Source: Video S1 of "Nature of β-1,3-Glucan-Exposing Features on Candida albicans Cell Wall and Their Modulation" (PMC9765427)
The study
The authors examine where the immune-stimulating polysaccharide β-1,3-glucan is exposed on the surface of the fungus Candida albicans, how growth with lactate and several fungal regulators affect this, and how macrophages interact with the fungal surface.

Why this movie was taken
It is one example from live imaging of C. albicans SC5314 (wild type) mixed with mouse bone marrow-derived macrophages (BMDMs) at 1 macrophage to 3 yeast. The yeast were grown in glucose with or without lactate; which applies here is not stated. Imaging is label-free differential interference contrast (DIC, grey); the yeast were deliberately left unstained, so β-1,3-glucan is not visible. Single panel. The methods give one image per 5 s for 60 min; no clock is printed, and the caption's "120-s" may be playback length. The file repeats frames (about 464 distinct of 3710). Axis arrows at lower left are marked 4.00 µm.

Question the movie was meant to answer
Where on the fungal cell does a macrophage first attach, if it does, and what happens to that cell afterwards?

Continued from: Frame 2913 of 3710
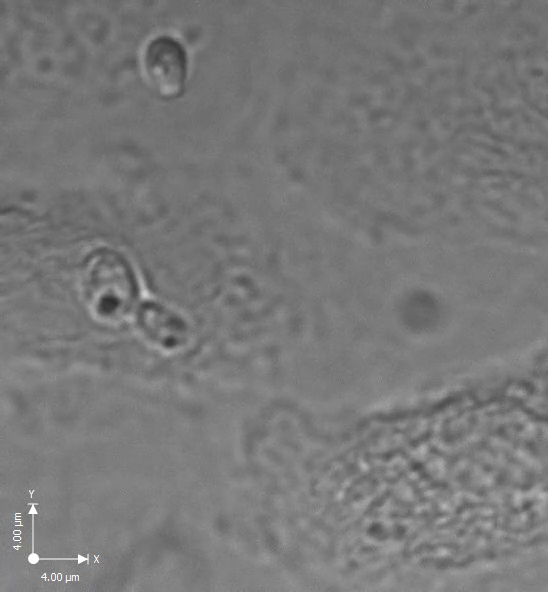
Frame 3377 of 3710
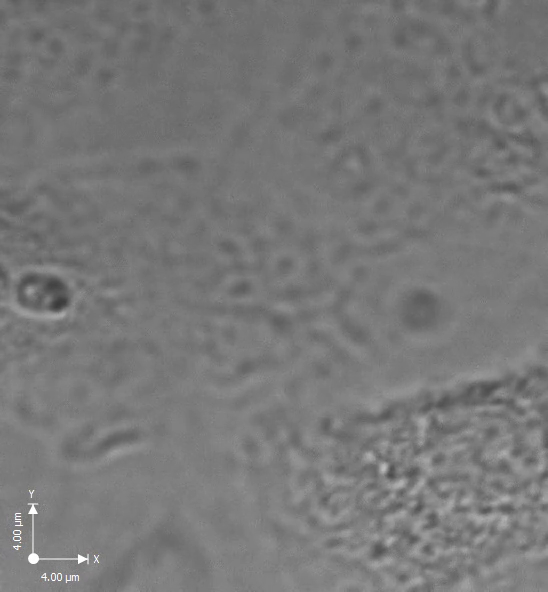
The thin macrophage keeps carrying the joined yeast inward, as expected for swallowed cargo, though closed uptake is still unproven. Over nearly 5 min, the daughter travels about 9 µm at a fairly steady 2 µm/min, while the granular macrophage's edge stays nearly in place. The pair turns about 30°, mostly early, until the mother leads and the daughter trails in line, as if towed from the mother's side. Large bead phagosomes in other macrophages move toward the nucleus at about this speed, chiefly on microtubules, but actin retrograde flow runs at a similar rate (PMC5719076), so speed alone does not separate them. The mother leaves view almost entirely, so her fate can't be followed.

The thin macrophage's mottled cytoplasm extends far behind the yeast, so its margin spreads opposite to the cargo's travel, and a new fold, probably a ruffle, appears at its side. The free yeast drifts away uncaptured.

Bright points flank both sides of the neck for the first few minutes, as overlapping halos would. Later a rounded outline slides from the mother's end across the neck and about 2 µm along the daughter in under a minute, then is lost. It is probably a vesicle or a fold of membrane around the yeast. The daughter looks intact, with no visible germ tube or lysis.

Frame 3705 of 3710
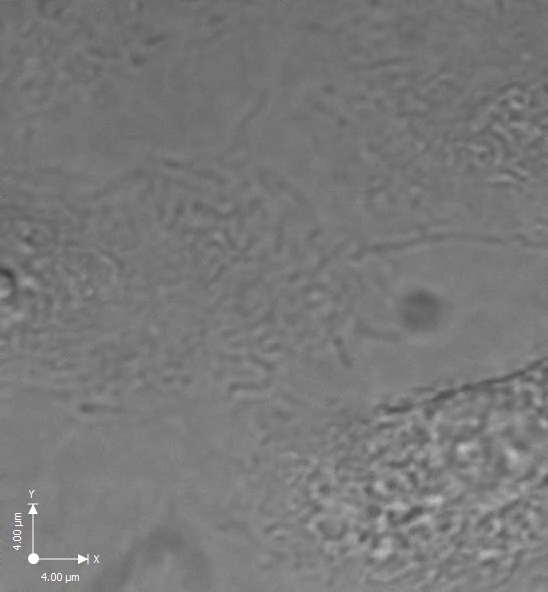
The thin macrophage keeps drawing the yeast pair toward its cell body, now more slowly. Over roughly 3.5 min the daughter's trailing end moves about 4 µm in the same direction, at just over 1 µm/min on average compared with about 2 µm/min before, until only that end remains in view. This sustained travel still fits phagosome transport or actin retrograde flow. The daughter shows no germ tube or lysis before most of it leaves view, but sealing of a phagosome and later killing or escape can't be judged.

The macrophage's side fold shrinks early on, as a transient ruffle would. A focus shift midway then makes fine surface ridges and cell borders crisper, including two bright spots, probably nucleoli, in the granular macrophage, whose edge hasn't advanced.

Across the movie, the first contact that held was the mother's shoulder beside the neck, followed by tethering, hauling and probable engulfment. This suits local glucan exposure but doesn't identify the ligand.

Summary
Macrophages bind fungi through surface receptors and use actin-driven membrane to hold and swallow them. Times assume 5 s per distinct image, about 39 min in total. For roughly 17 min, the non-motile mother-daughter yeast pair drifts and tumbles, probably by Brownian motion or flow. It overlaps the granular macrophage's lamella from about 2 to 5.5 min and again near 8 min without lasting attachment, while the thin macrophage spreads toward it from the other side. At 17-18 min, membrane, probably from the thin macrophage, gathers at the mother's shoulder beside the neck. Between about 18 and 23 min it lengthens into a ruffled tether and widens into a sheet while the pair swings with it. From about 23.5 to 26.5 min, the tether shortens and folds around both cells, probably through actomyosin contraction. The coat draws in on the mother first and stays loose around the daughter for about 2 min more. The macrophage then spreads past the pair and carries it inward, the mother leading, until little remains in view at 38.6 min. This is probably engulfment, but a sealed phagosome is never shown.

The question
The movie answers this partly. The first contact that held was on the mother's shoulder beside the mother-bud neck, near a suspected bud scar. Frames 1641-1761 show it forming, and frames 1961-2249 show it keeping its place beside the mother's bright granule while the pair turns. Earlier overlaps at the mother's far pole (frame 529), the daughter's flank (frame 529) and her outer pole (frame 801) did not persist, though a brief touch there can't be excluded. Afterwards the yeast was tethered, hauled in and coated with membrane (frames 2297-2537) and carried inward, probably swallowed (frames 2913-3705). The site suits local β-1,3-glucan exposure: in other work Dectin-1 bound wild-type yeast only at the mother's bud scar (PMC8775328). But neither glucan nor receptor is visible here, and one event shows no general preference. A companion movie of this study is captioned as attachment at the mother's distal end. The yeast's final fate is off view.

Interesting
1. Two macrophages reached the yeast early, and neither held it; only the thin one did so later, at the neck shoulder. Either macrophages differ in readiness or the first contacts lacked exposed ligand. I am unsure, with one example. Glucan and Dectin-1 imaging over many encounters, with receptor blocking, could separate these.

2. The tether grew to about 10-12 µm before shortening and drawing the yeast in. The macrophage may secure cargo first and contract later. I am moderately confident of this order, but not of the force, since flow could contribute. F-actin and myosin II reporters, with myosin inhibition during controlled flow, would test it.

3. The pair moved inward at about 2 µm/min, then just over 1 µm/min. In other macrophages, 3 µm bead phagosomes travel persistently toward the nucleus at about 2.3 µm/min, chiefly on microtubules, and this is also close to actin retrograde flow (PMC5719076). The speed therefore fits a transported phagosome well, but can't exclude yeast riding the cortex. An outside-accessible yeast stain, a phagosome-membrane marker and nocodazole would distinguish them.

